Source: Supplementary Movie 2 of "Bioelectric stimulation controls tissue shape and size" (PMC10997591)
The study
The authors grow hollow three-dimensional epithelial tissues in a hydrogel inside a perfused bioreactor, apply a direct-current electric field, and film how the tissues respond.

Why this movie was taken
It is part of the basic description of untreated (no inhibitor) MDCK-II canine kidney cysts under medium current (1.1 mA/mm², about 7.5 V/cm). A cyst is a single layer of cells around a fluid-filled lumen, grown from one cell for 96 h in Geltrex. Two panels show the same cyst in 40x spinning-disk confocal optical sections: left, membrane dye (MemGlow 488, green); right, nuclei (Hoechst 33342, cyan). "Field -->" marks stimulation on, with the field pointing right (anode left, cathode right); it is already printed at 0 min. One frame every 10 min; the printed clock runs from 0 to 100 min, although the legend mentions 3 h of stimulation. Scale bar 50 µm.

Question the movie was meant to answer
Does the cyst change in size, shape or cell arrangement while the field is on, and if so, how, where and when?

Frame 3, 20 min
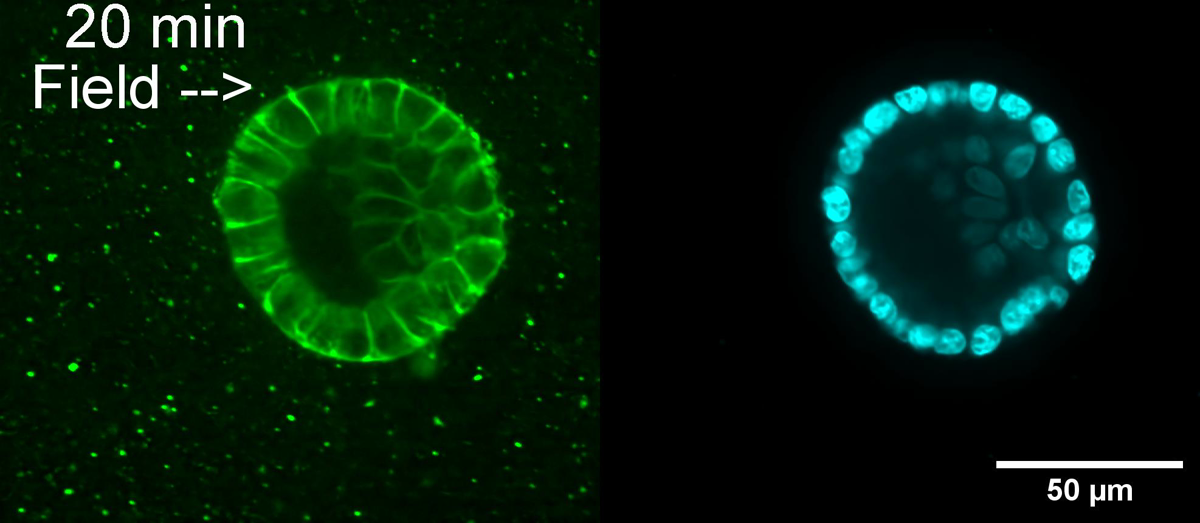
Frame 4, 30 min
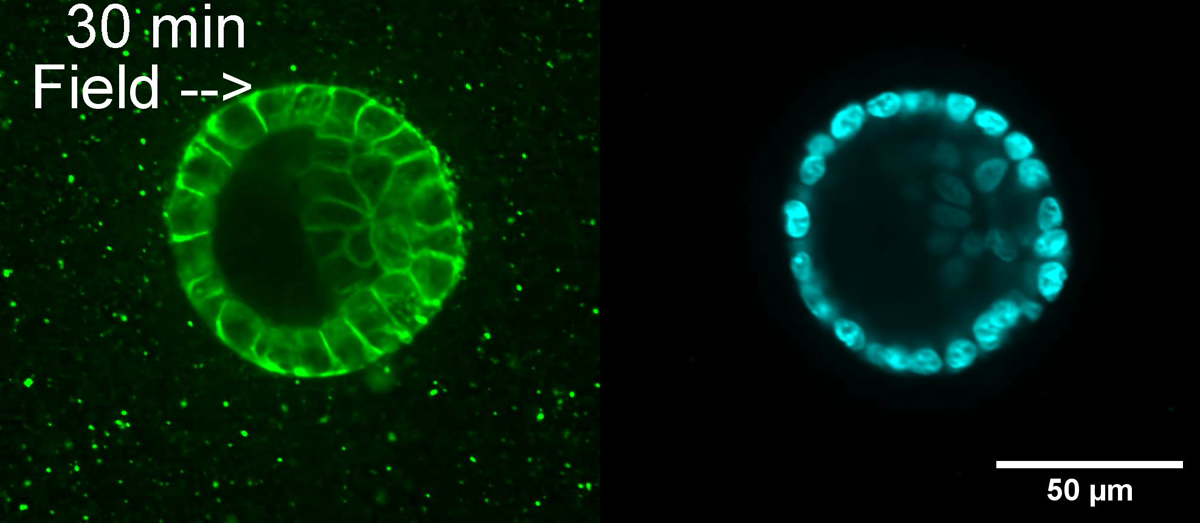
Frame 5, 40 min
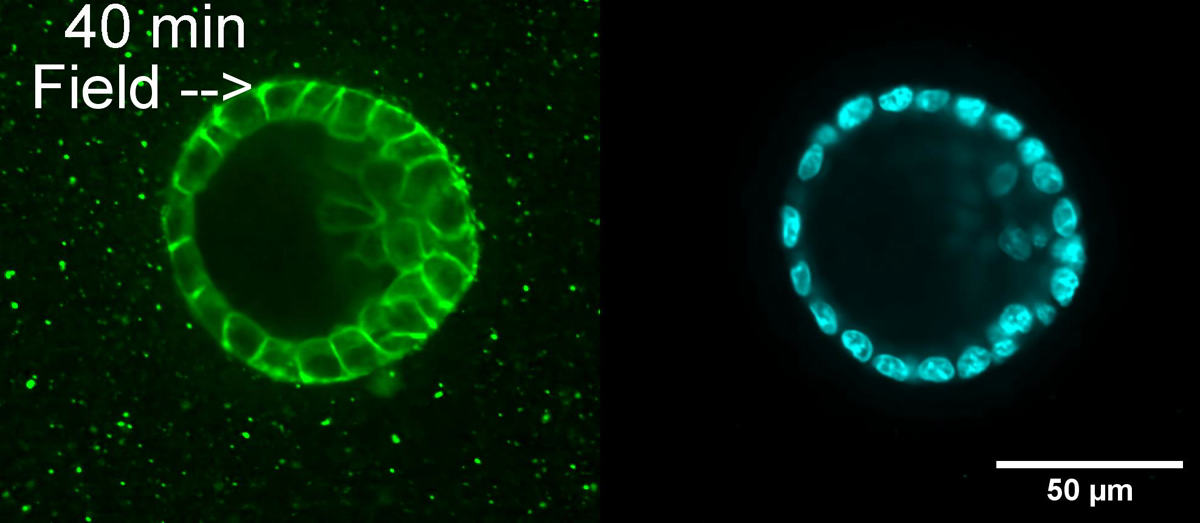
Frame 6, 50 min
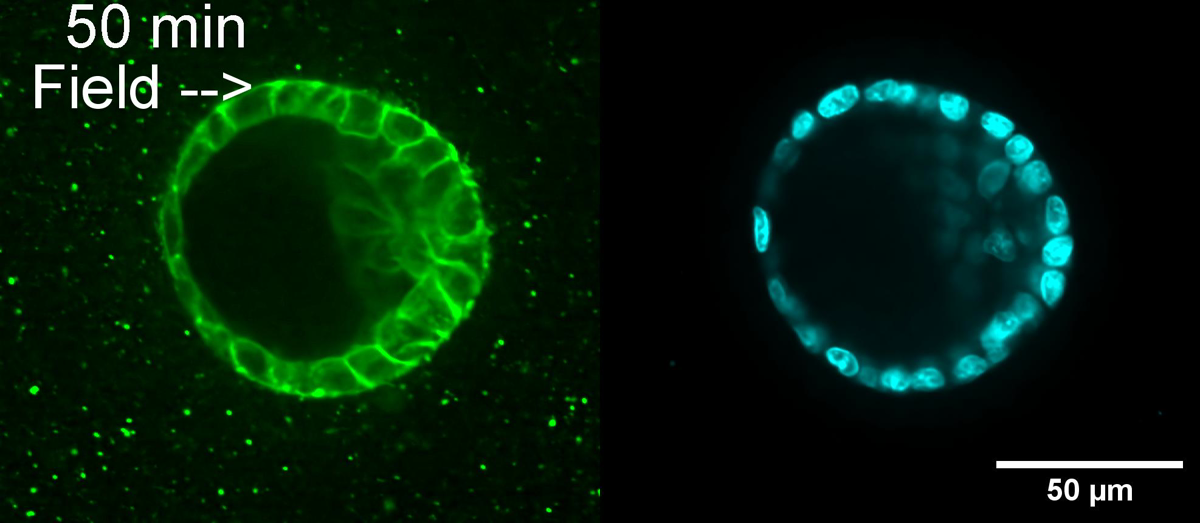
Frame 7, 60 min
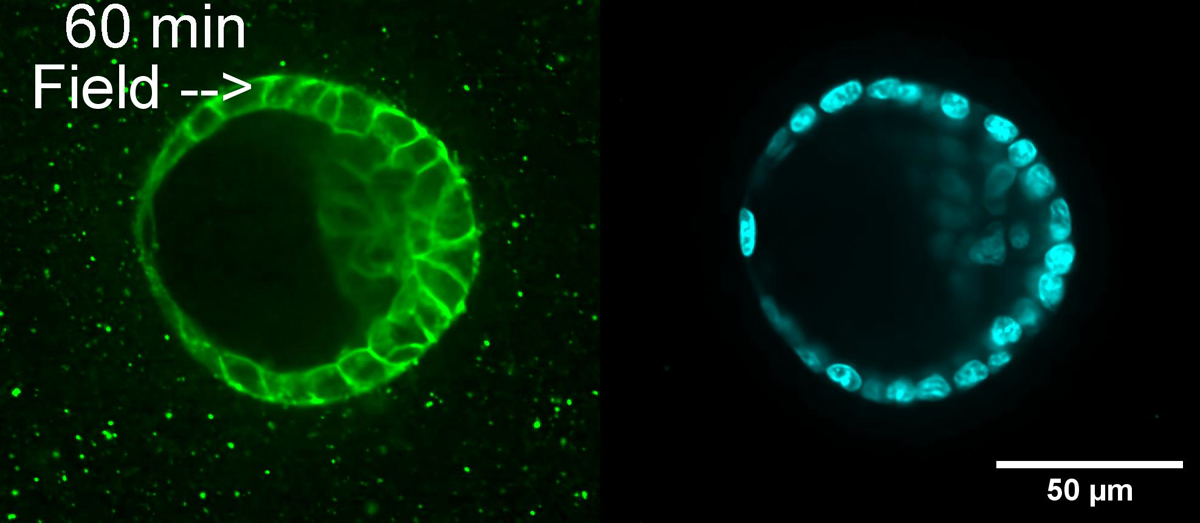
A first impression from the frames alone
Stimulated cyst inflates, and the lumen grows far more than the outer diameter suggests. Seen: the outer diameter rises from about 75 to 90 µm by 60 min, then to about 96 x 87 µm, with the same nuclei in the same order and no visible gap. Inference from rough dimensions: a wall nearly 20 µm thick at 0 min leaves a lumen radius of about 17-20 µm, against about 37 µm at the end. Lumen volume would then grow severalfold, perhaps close to tenfold, while total volume rises less than twofold and wall volume stays roughly constant. That implies net fluid gain rather than cell growth. Established: epithelial fluid entry follows ion transport. Growth this fast in a slow-growing kidney cyst is unusual, but no field-off period in this movie ties it to the field.

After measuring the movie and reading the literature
Kidney cyst in a field gains mostly fluid
During 80 minutes in an electric field this hollow kidney cyst roughly doubled in estimated total volume, most of it by several-fold growth of its fluid-filled cavity with little change in wall volume, which is the inflation the source paper already reports.

Two tests the claim needs could not be run: no 3D stacks are provided, and this movie has no field-off period. What follows rests on single sections of one cyst, with a second cyst (Movie 1) traced at three times.

The cyst does inflate, and most of the added volume is lumen. I traced the outer surface and apical boundary by hand in all 11 frames, because thresholding failed. Equivalent diameter rises from 72 to 89 µm at 60 min and peaks at 91 µm at 80 min. Estimated total volume goes 193 -> 380 pL, lumen 22 -> 195 pL and wall 170 -> 185 pL. The lumen therefore grows about 7-11 fold while the total doubles, as the first reader estimated. The wall is only roughly constant: other ways of measuring it give a 12% or 26% rise, and Movie 1 gives 19%, so modest cell swelling is not excluded.

The main threat is the focal plane, which moves: a bleb leaves focus after 0 min and returns at 70, and gel puncta lose a common shift at 0-10, 60-70 and 80-90 min. Between 10 and 60 min, where coherence is better though uneven, the lumen still grows 4.6-fold and the nearest puncta move outward. If both sections were 10 µm off the equator the overall ratio falls to 6.3. 'Severalfold' is safe; 'tenfold' is an upper end.

Growth follows field-on in 2 of 2 other movies measured: Movie 1 lumen 11-16 pL before and 237 pL at 90 min; Movie 3 area 1.00-1.05 before and 2.12 at peak. But it is not universal or unlimited. Movie 8 does not inflate, this cyst stops growing after 80 min, and Movie 3 begins to decline before the field is switched off.

The best explanation is net fluid entry during stimulation. The fluid gain is inferred from seen boundaries. Its cause and its dependence on ion transport are not tested here; they rest on the paper's controls (Fig. 1) and inhibitors (Fig. 2). My rate, about 2.2 pL/min, matches the paper's about 2. Heating by the current was not tested.

This is the paper's central claim. Its text says the luminal space expands, citing this movie, and its model assumes conserved cell volume. Fig. 4a appears to show the same cyst. Drug-driven lumen growth in MDCK spheroids is known too (PMC8460836). Only an approximate lumen/wall split is left, and unviewed supplementary panels might contain it. Real, correctly read, already explained: low interest.

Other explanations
1) Changing section through an unchanged cyst, about 5% as the main cause. For: the plane jumps, and a 0 min section about 30 µm off the equator could reproduce the lumen change. Against: growth through 10-60 min while the bleb stays similarly blurred and many puncta persist; the anode wall flattens; Movie 3 doubles in transmitted light. The needed test, a 3D stack, is not available.
2) Cell growth, swelling or proliferation, under 5% as the main cause. Nuclei do not increase clearly and most added volume is lumen under every boundary used. A secondary cell swelling of 10-25% is NOT excluded: wall estimates rose 9%, 12% or 26% here and 19% in Movie 1.
3) Endogenous growth, perfusion or heating, about 5%. Against growth and perfusion: field-off stretches in Movies 1 and 3 and unstimulated controls. Resistive heating appears only with current and no tool result tested it; the stage was incubated and inhibitors reduce the response, which argues against it only indirectly.
4) Wall redistribution by electrotaxis alone: explains asymmetry, not the rise in total volume; Movie 8 shows asymmetry with little inflation.

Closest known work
Nearest: PMC10997591 (opened, the source): same inflation, controls and proposed mechanism. What is left is only an estimated lumen/wall split in two cysts. PMC8460836 (opened passages): MDCK spheroids given a V2 receptor agonist for 4 h gain lumen area with little change in cell thickness; chemical, not electrical. PMC12238380 (opened passages): lumen-to-cyst area index, luminal pressure and micropipette inflation of MDCK cysts; no field. PMC3594167 (abstract only): CFTR-dependent fluid secretion in MDCK cyst growth. Searches 25, 34 and 37 returned no other paper on electric-field inflation of cysts.

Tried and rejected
Automatic outer segmentation failed and was discarded. Automatic nuclear count shows no clear increase but is weak because of plane shifts. Long-interval puncta tracking had too few coherent matches (0-80 min 15/152; 20-60 min 45/143); correlation scores alone did not discriminate, so only common-shift counts were used. A constant-geometry, moving-plane account was rejected as main cause. My first draft claimed wall volume constant within 10% in two cysts; the other boundary (+26%) and Movie 1 (+19%) contradict that, so it was narrowed.

